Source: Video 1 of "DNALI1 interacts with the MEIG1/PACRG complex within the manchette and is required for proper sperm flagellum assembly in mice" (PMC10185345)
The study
DNALI1 is a dynein light intermediate chain, originally known as an axonemal component from Chlamydomonas. The authors study its binding partners and make mice in which the Dnali1 gene is inactivated only in male germ cells (Dnali1 COIN allele with Stra8-iCre), then examine fertility, sperm and testis.

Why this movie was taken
It is the control recording for the sperm analysis, to be compared with a second movie from a conditional knockout male at the same dilution. The methods give the controls as Stra8-iCre; Dnali1 COIN/+ mice. Sperm were washed out of the cauda epididymis into PBS at 37°C and viewed by light microscopy; motility and velocity were measured in ImageJ with MTrackJ. Single panel, transmitted light, with no fluorescent marker, so colour reports nothing. Label in frame: Control. Scale bar 100 µm. No clock is printed and the frame interval is not stated. The paper does not identify the larger pale or bright objects in the field.

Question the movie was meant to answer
How abundant are sperm from a control male, and what movement, if any, do they and their flagella show?

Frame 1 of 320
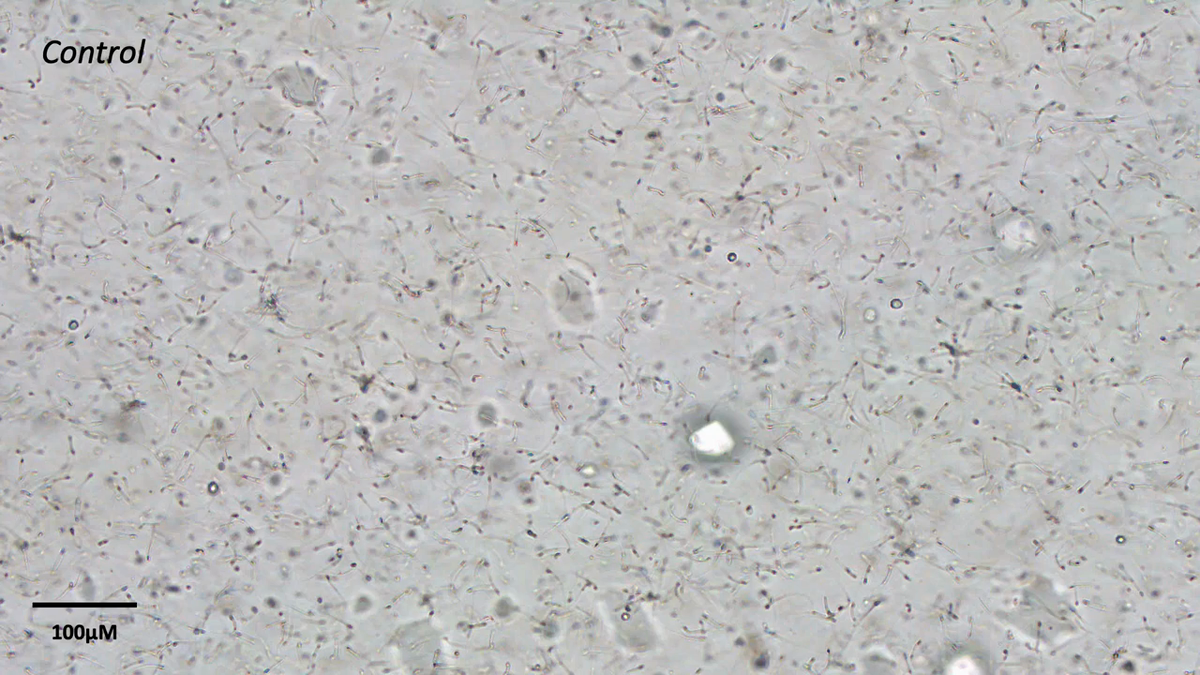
These are mature mouse sperm washed from the cauda epididymis, the store where they are normally held nearly quiescent until dilution activates swimming. Each carries a compact head, a mitochondria-wrapped midpiece and a long, tapering flagellum. Inside the flagellum, axonemal dyneins use ATP to slide neighbouring microtubule doublets, and structural constraints turn that sliding into travelling bends. DNALI1 is related to a Chlamydomonas light intermediate chain of inner-arm dyneins, so its loss could impair the beat, sperm assembly in the testis, or both. These control germ cells should keep one working Dnali1 allele, and so set the reference for sperm output and motility.

The male has delivered abundant sperm: many hundreds of cells fill the field, most lying singly as small dark heads with a stiff-looking proximal tail that thins and fades distally. Many flagella are gently curved and point in all directions, with no common alignment. A few sperm gather in small dark clumps, probably stuck together. Much of each tail is faint or out of focus, so fading does not mean a short flagellum. Curvature in one still could be an active bend or a passive shape, so the coming frames must show which cells beat and advance. The larger pale and bright bodies remain unidentified.

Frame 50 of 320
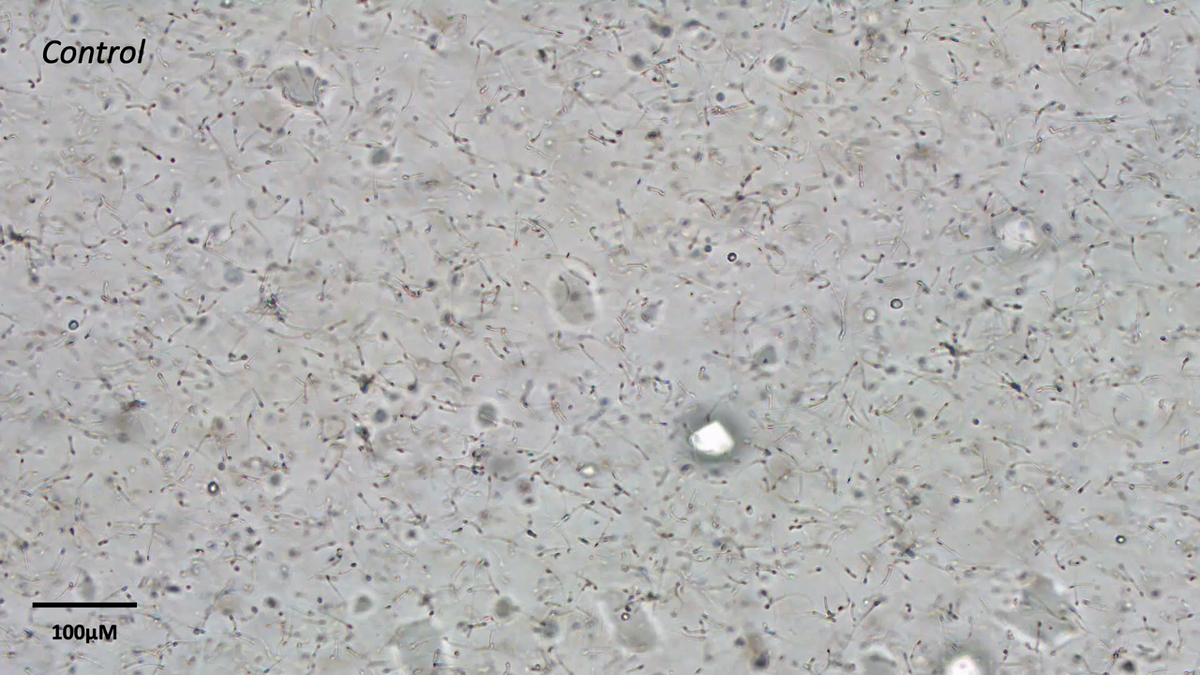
The sperm have not yet been given time to show whether they move: the movie opens on one still image held for 49 frames, and frame 50 is the first new moment. Every head, tail curve and clump is therefore where it was, and the stillness says nothing about attachment, weak activation or death. It also leaves open whether the gentle curves seen in the first still are resting shapes or beats caught in mid-stroke.

What would settle this is known from other work. A beating flagellum passes bends along its length, and a free sperm turns that wave into forward travel, whereas a sperm whose head is stuck can only swing its tail. Mouse sperm beat faster when bicarbonate raises their cAMP through soluble adenylyl cyclase (PMC2991337), and plain PBS has no added bicarbonate, so these cells may beat more slowly than fully activated sperm. So far this control shows abundance only.

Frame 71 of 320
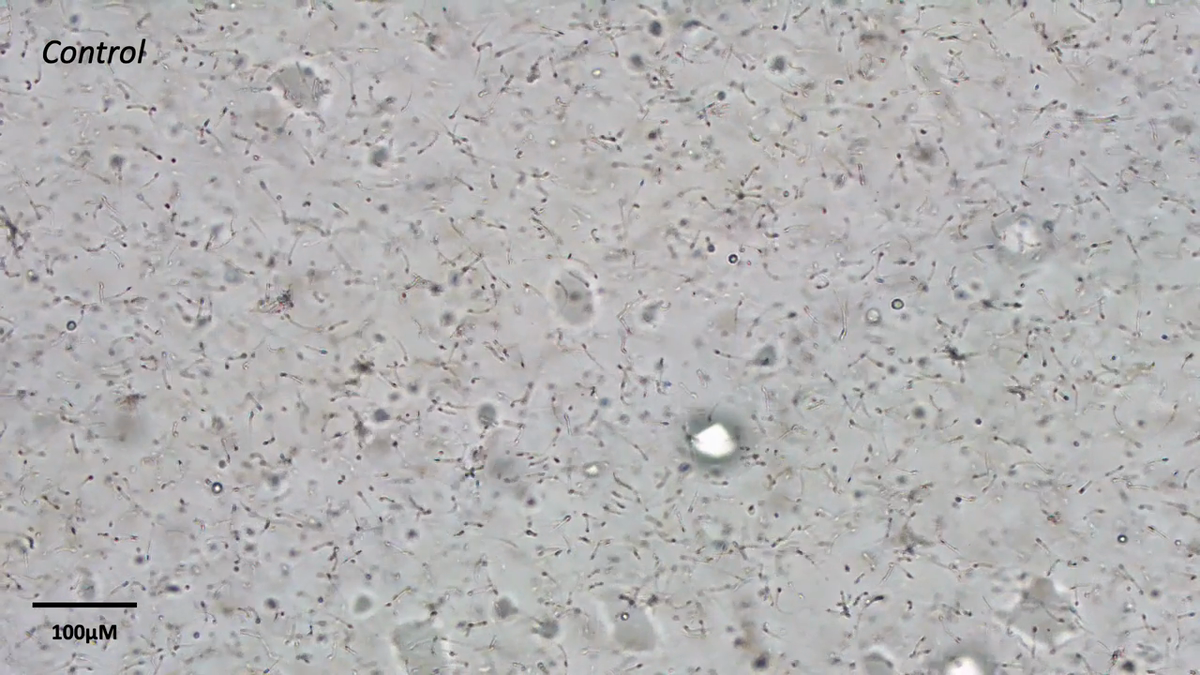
The control sperm are now visibly beating. A dark-headed sperm beside a small bright particle shows it most clearly: its straight tail bends, the bend passes along it over roughly ten frames while the head swivels, and the tail then settles into a curve of the opposite sense. A bend moving along the tail is what dynein-driven sliding of the microtubule doublets produces, and neither drift nor loss of focus would give it.

Other cells move too. Below the dense clump to the right of the hairpin-folded sperm, a short rod-like cell turns through about a right angle. The small tangled clump in the left half shifts roughly 13 µm while its outline changes, whereas nearby round particles move only a micrometre or two, so the attached flagella probably drive it rather than flow.

A minority of sperm do stay put. The hairpin-folded cell keeps its shape, as an inactive or dead cell would. Cell positions change little enough between neighbouring frames that some paths can be followed, but without a frame interval they give no speed.

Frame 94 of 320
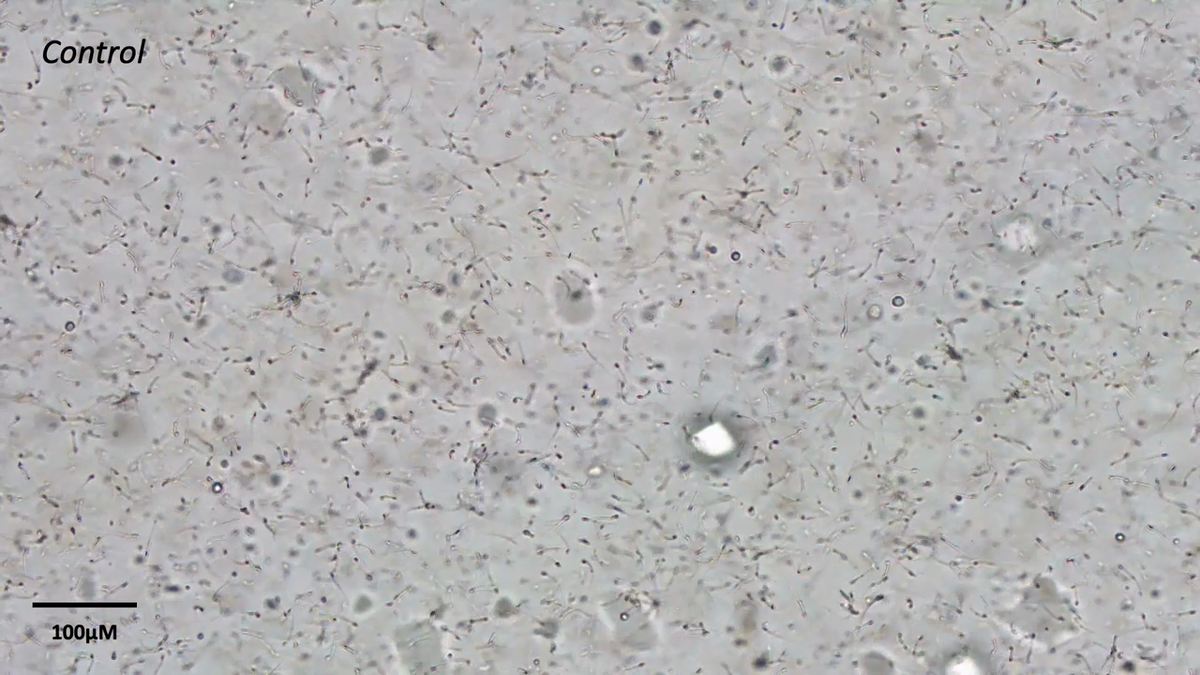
Most of this control population is moving, and the held cells are the minority. Only about a fifth to a quarter of the dark head-sized spots, round particles included, keep their place for tens of frames; roughly two-fifths are in any one place only briefly. Dynein-driven beating is the likely cause, because the round particles between the cells barely shift.

The rod-like cell below the dense clump shows why heads seem to vanish. It keeps turning, shortens to a dark dot as it points along the line of sight, then lengthens again in a new direction. A sperm that leaves the sharp plane this way has not swum off or died.

The small tangled clump in the left half moves on by about 10 µm in the same direction as before, while the dense clump right of the hairpin-folded cell stays nearly in place and rearranges its projecting heads and tails. The hairpin cell keeps its form, with no resolvable beat. Sperm density shows no clear change.

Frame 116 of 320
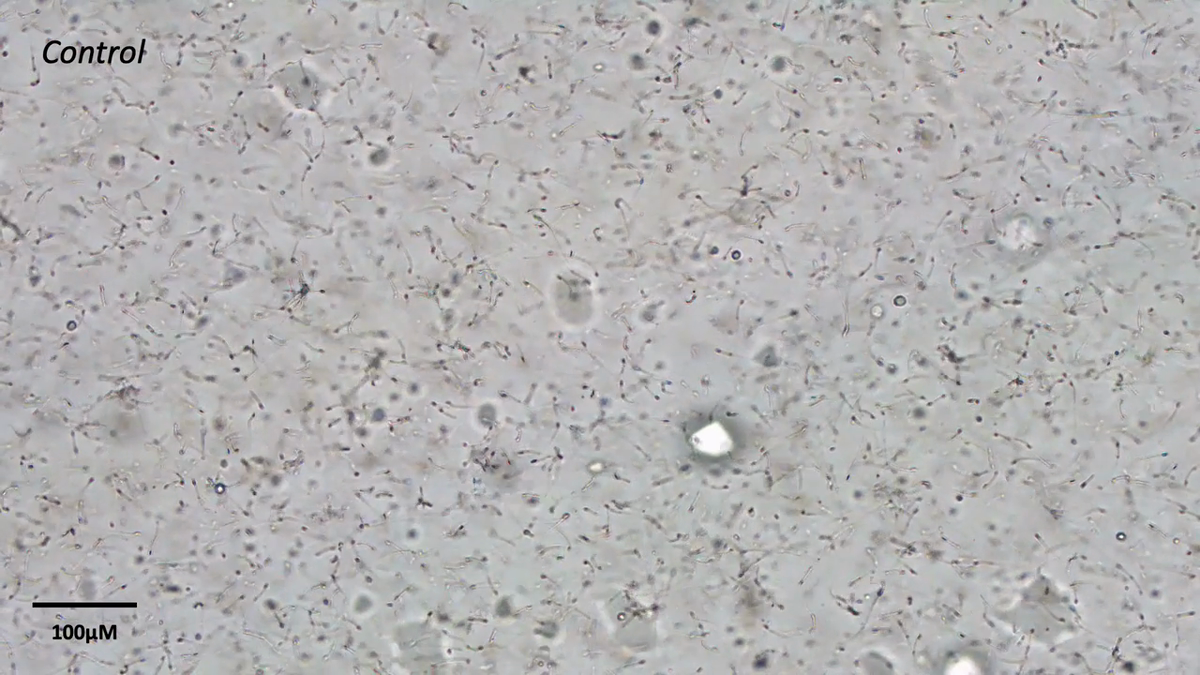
The control sperm keep beating, and single cells can be followed over short stretches. Beside the large bright body, one head travels roughly 16 µm in seven frames with its tail trailing, which fits a free sperm driven by its own flagellum.

The clumps behave differently from one another. The clump right of the hairpin-folded cell keeps its centre within a few micrometres but changes form repeatedly, from elongated to splayed to compact with radiating projections; flagella pulling in different directions would do that. In the left half, the small tangled clump again moves about 8–10 µm the same way, so it is not anchored. A drawn-out clump nearby becomes shorter and looser, either because sperm left it or because parts tilted out of focus.

The hairpin cell keeps its shape. Plain PBS supplies no sugar, so the beating probably relies on stored fuel or carried-over epididymal fluid; mouse sperm in nutrient-free medium stop within 30–40 minutes but stay alive (PMC10466171). Activity shows no decline here.

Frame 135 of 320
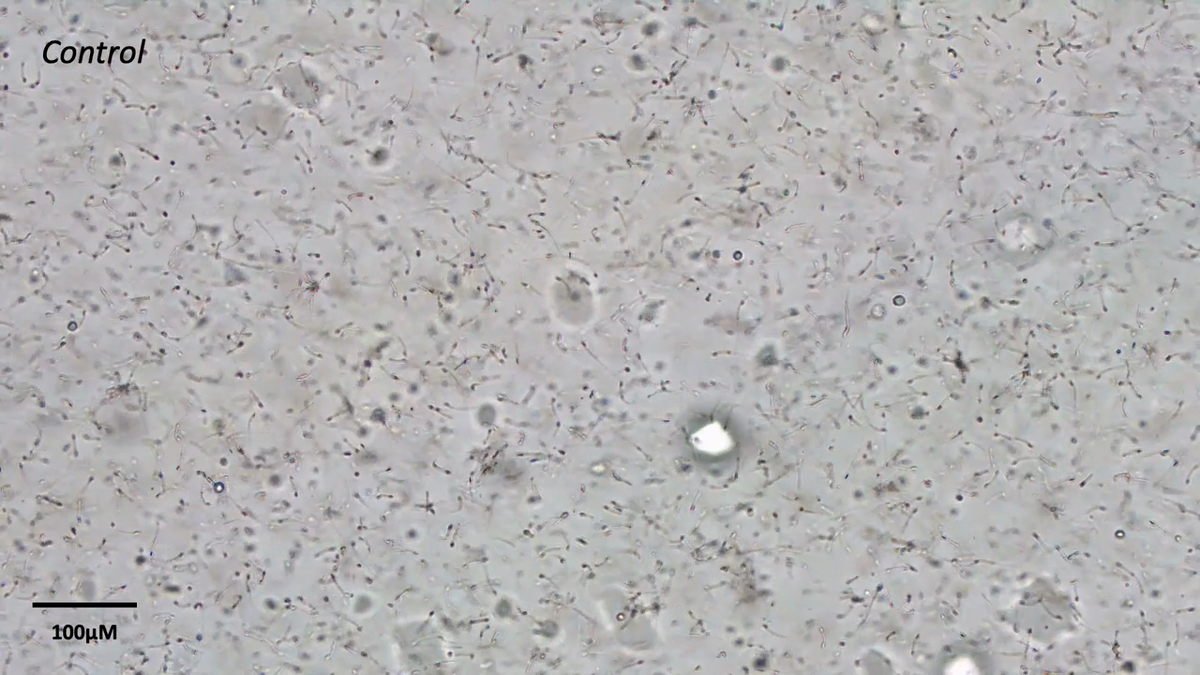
Several clumps are now travelling as well as changing shape, as expected if flagella thrust unequally on groups that are loosely held or free. In the left half, the small tangled clump goes from compact and dark to splayed, with thin tails fanning out by the end, and moves another 11 µm along its earlier course. The clump right of the hairpin-folded cell, which had stayed nearly in place, shifts about 9 µm the opposite way. One current could hardly push the two in opposite directions while round particles move only a micrometre or two.

The drawn-out clump darkens and lengthens again partway through, then loosens. That return makes lasting loss of sperm a less likely reason for its earlier shortening; flagella pulling it about, or tilting it through focus, fits better. A third, broader clump near the pale bodies stays in its neighbourhood.

A single head near the small tangled clump travels roughly 20 µm in seven frames along a curved path, as a swimming sperm would. The population neither visibly thins nor becomes quiet.

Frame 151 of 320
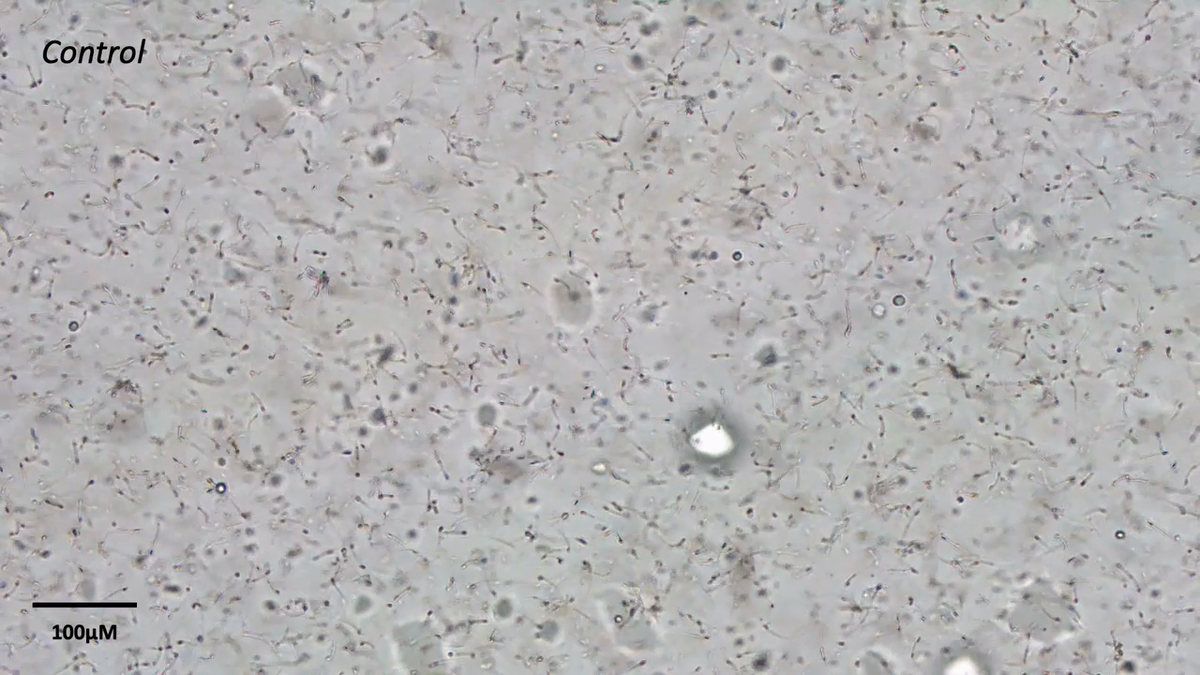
The clump right of the hairpin-folded cell turns and travels at once, as expected if its flagella pull unevenly and generate both a net thrust and a torque. It splays into several arms and later lies as a slanted streak, while its centre moves about 9 µm farther along the course it had begun. At this scale viscosity damps motion almost at once, so the group moves only as long as its flagella push. The hairpin cell beside it does not change shape.

Just beyond this clump a single head passes a round particle at about 2–3 µm per frame while the particle stays nearly still, which points to active swimming rather than flow. In the left half, the small tangled clump advances another 13 µm.

The broad clump left of the large bright body becomes flatter and paler at times as dark tails over it disappear. Sperm may have left, or tails may have tilted out of focus. Abundance looks unchanged.

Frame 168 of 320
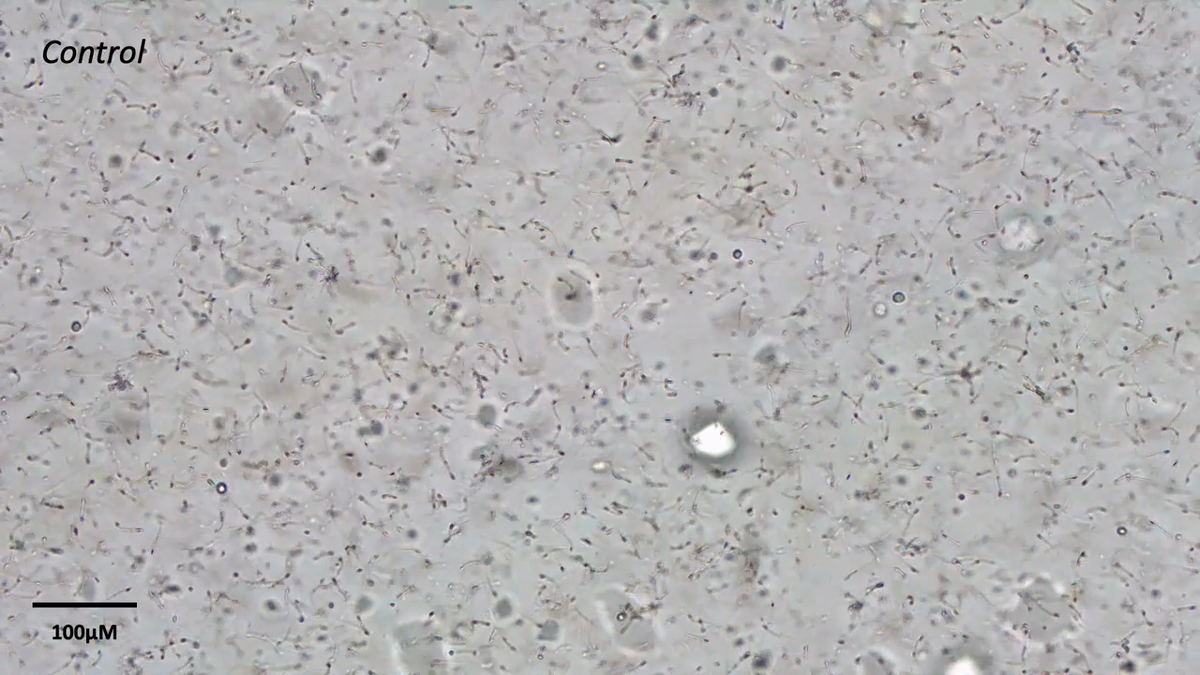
The sperm clumps keep reshaping, and two keep travelling. In the left half, the small tangled clump fans its tails out and draws in again while advancing about 10 µm, still on the same course. The clump beside the hairpin-folded cell leaves its slanted pose for a compact form with short arms and moves about 7 µm, so that pose was not a lasting attachment. A steady course through so many changes of shape suggests a lasting imbalance in how the flagella are arranged.

The drawn-out clump starts dense and slanted, turns pale, darkens and splays, opens into a loose loop, and ends thin and dispersed. Turning through focus as attached flagella bend could explain this, though a few sperm may have left. The broad clump near the bright body regains dark heads and tails, which weakens permanent departure as the reason it paled.

Below the drawn-out clump, a grey rounded body with sperm lying against it shifts by roughly 10 µm within a few frames while neighbouring particles stay put. Those sperm probably pushed it or stirred the fluid locally. Abundance looks unchanged.

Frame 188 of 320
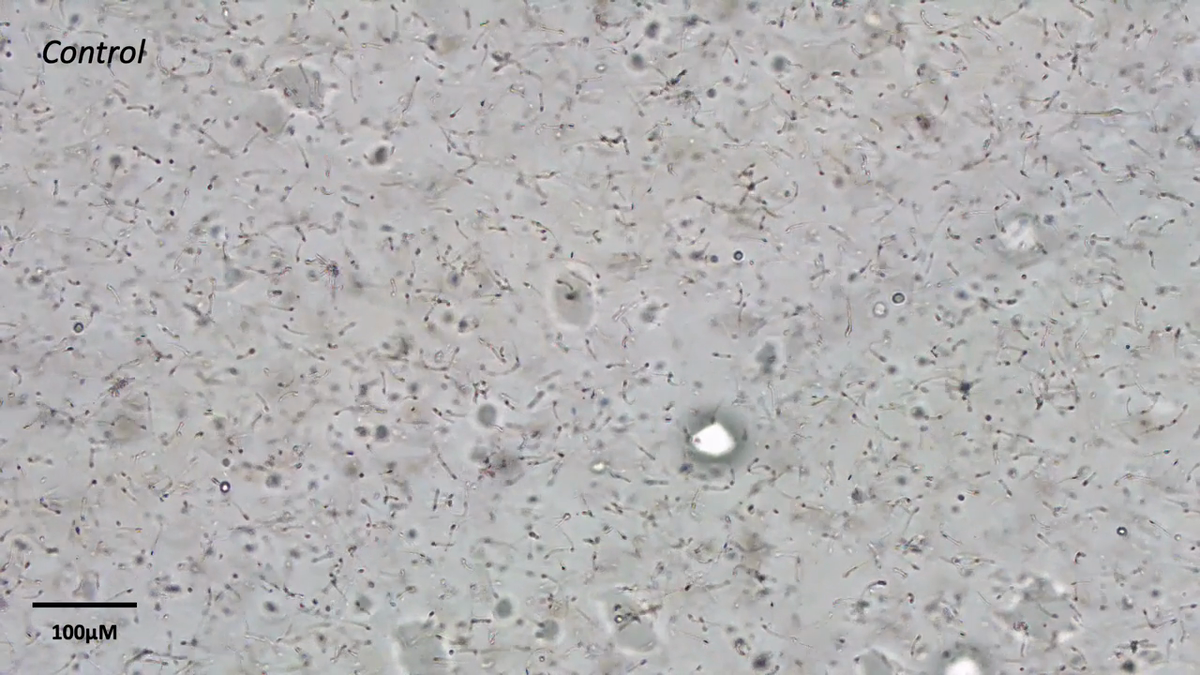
Single control sperm are swimming among the clumps. One heads away from the edge of the large bright body, its tail trailing, and covers roughly 20 µm in about eight frames, while the bright body stays fixed. That is the forward travel expected when an unattached flagellum passes bends along its length.

The clumps show no sign of running down. In the left half, the small tangled clump alternates between a compact mass and a fringe of radiating tails and advances another 10 µm. The clump beside the hairpin-folded cell goes from spread arms to a denser body and makes its largest move so far, about 12 µm, along the same course as before. Continued travel in one direction fits net thrust better than pivoting about a fixed point. The drawn-out clump pales and darkens, as expected if it tilts through focus, and shifts by a similar distance.

The grey rounded body below it moves several more micrometres, and a small round particle nearby moves slightly the same way, so a weak local current may contribute there. Sperm density looks unchanged.

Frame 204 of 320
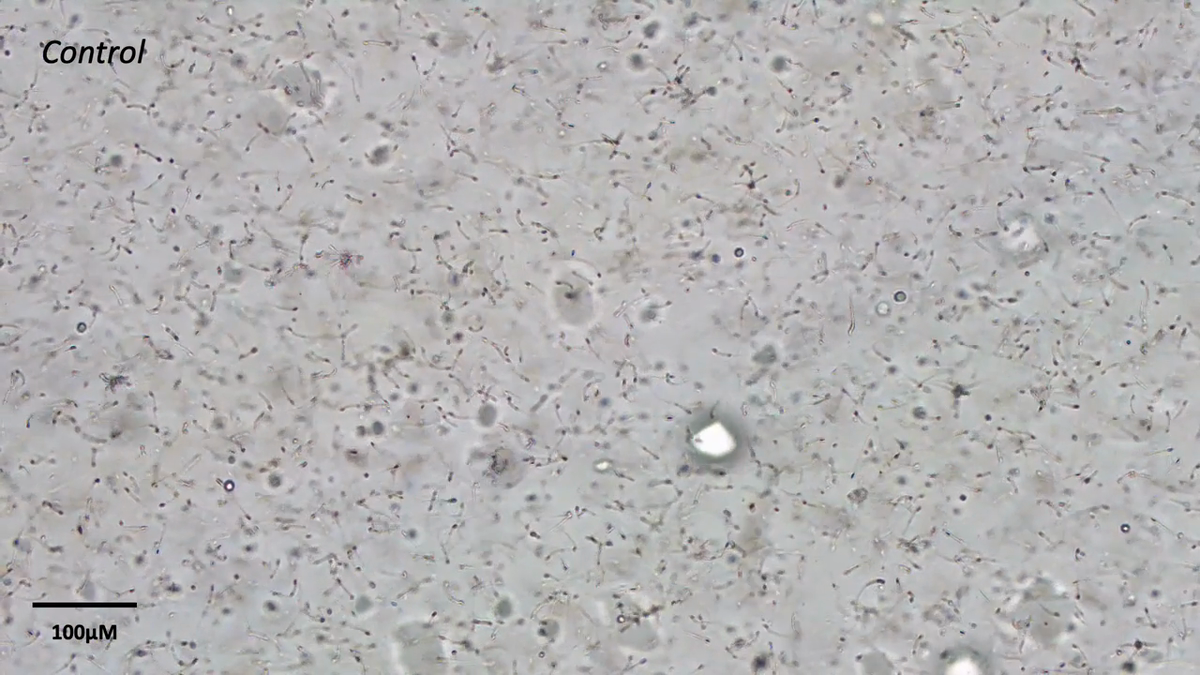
The small tangled clump in the left half keeps travelling, moving another 10 µm with thin tails spread around a dense core. Tails beating in many directions probably cancel most of one another's thrust, so the group advances far more slowly than a free sperm could. In Peromyscus mice, sperm in large aggregates likewise push against one another, and the largest groups often do not move (PMC4123693).

Single cells make the contrast plain. Near the drawn-out clump, one sperm swings its head from one side of its neighbours to the other, about 25 µm in ten frames, faster per frame than any clump moves over the interval.

Several widely spaced round particles shift a micrometre or two in a similar direction, while the large bright body, probably resting on the glass, stays fixed. A weak, broad drift is therefore present, but the clump moves several times farther.

The drawn-out clump pales and darkens almost in place. The clump beside the hairpin-folded cell slants, splays, then compacts, and moves about 7 µm. Sperm abundance looks unchanged.

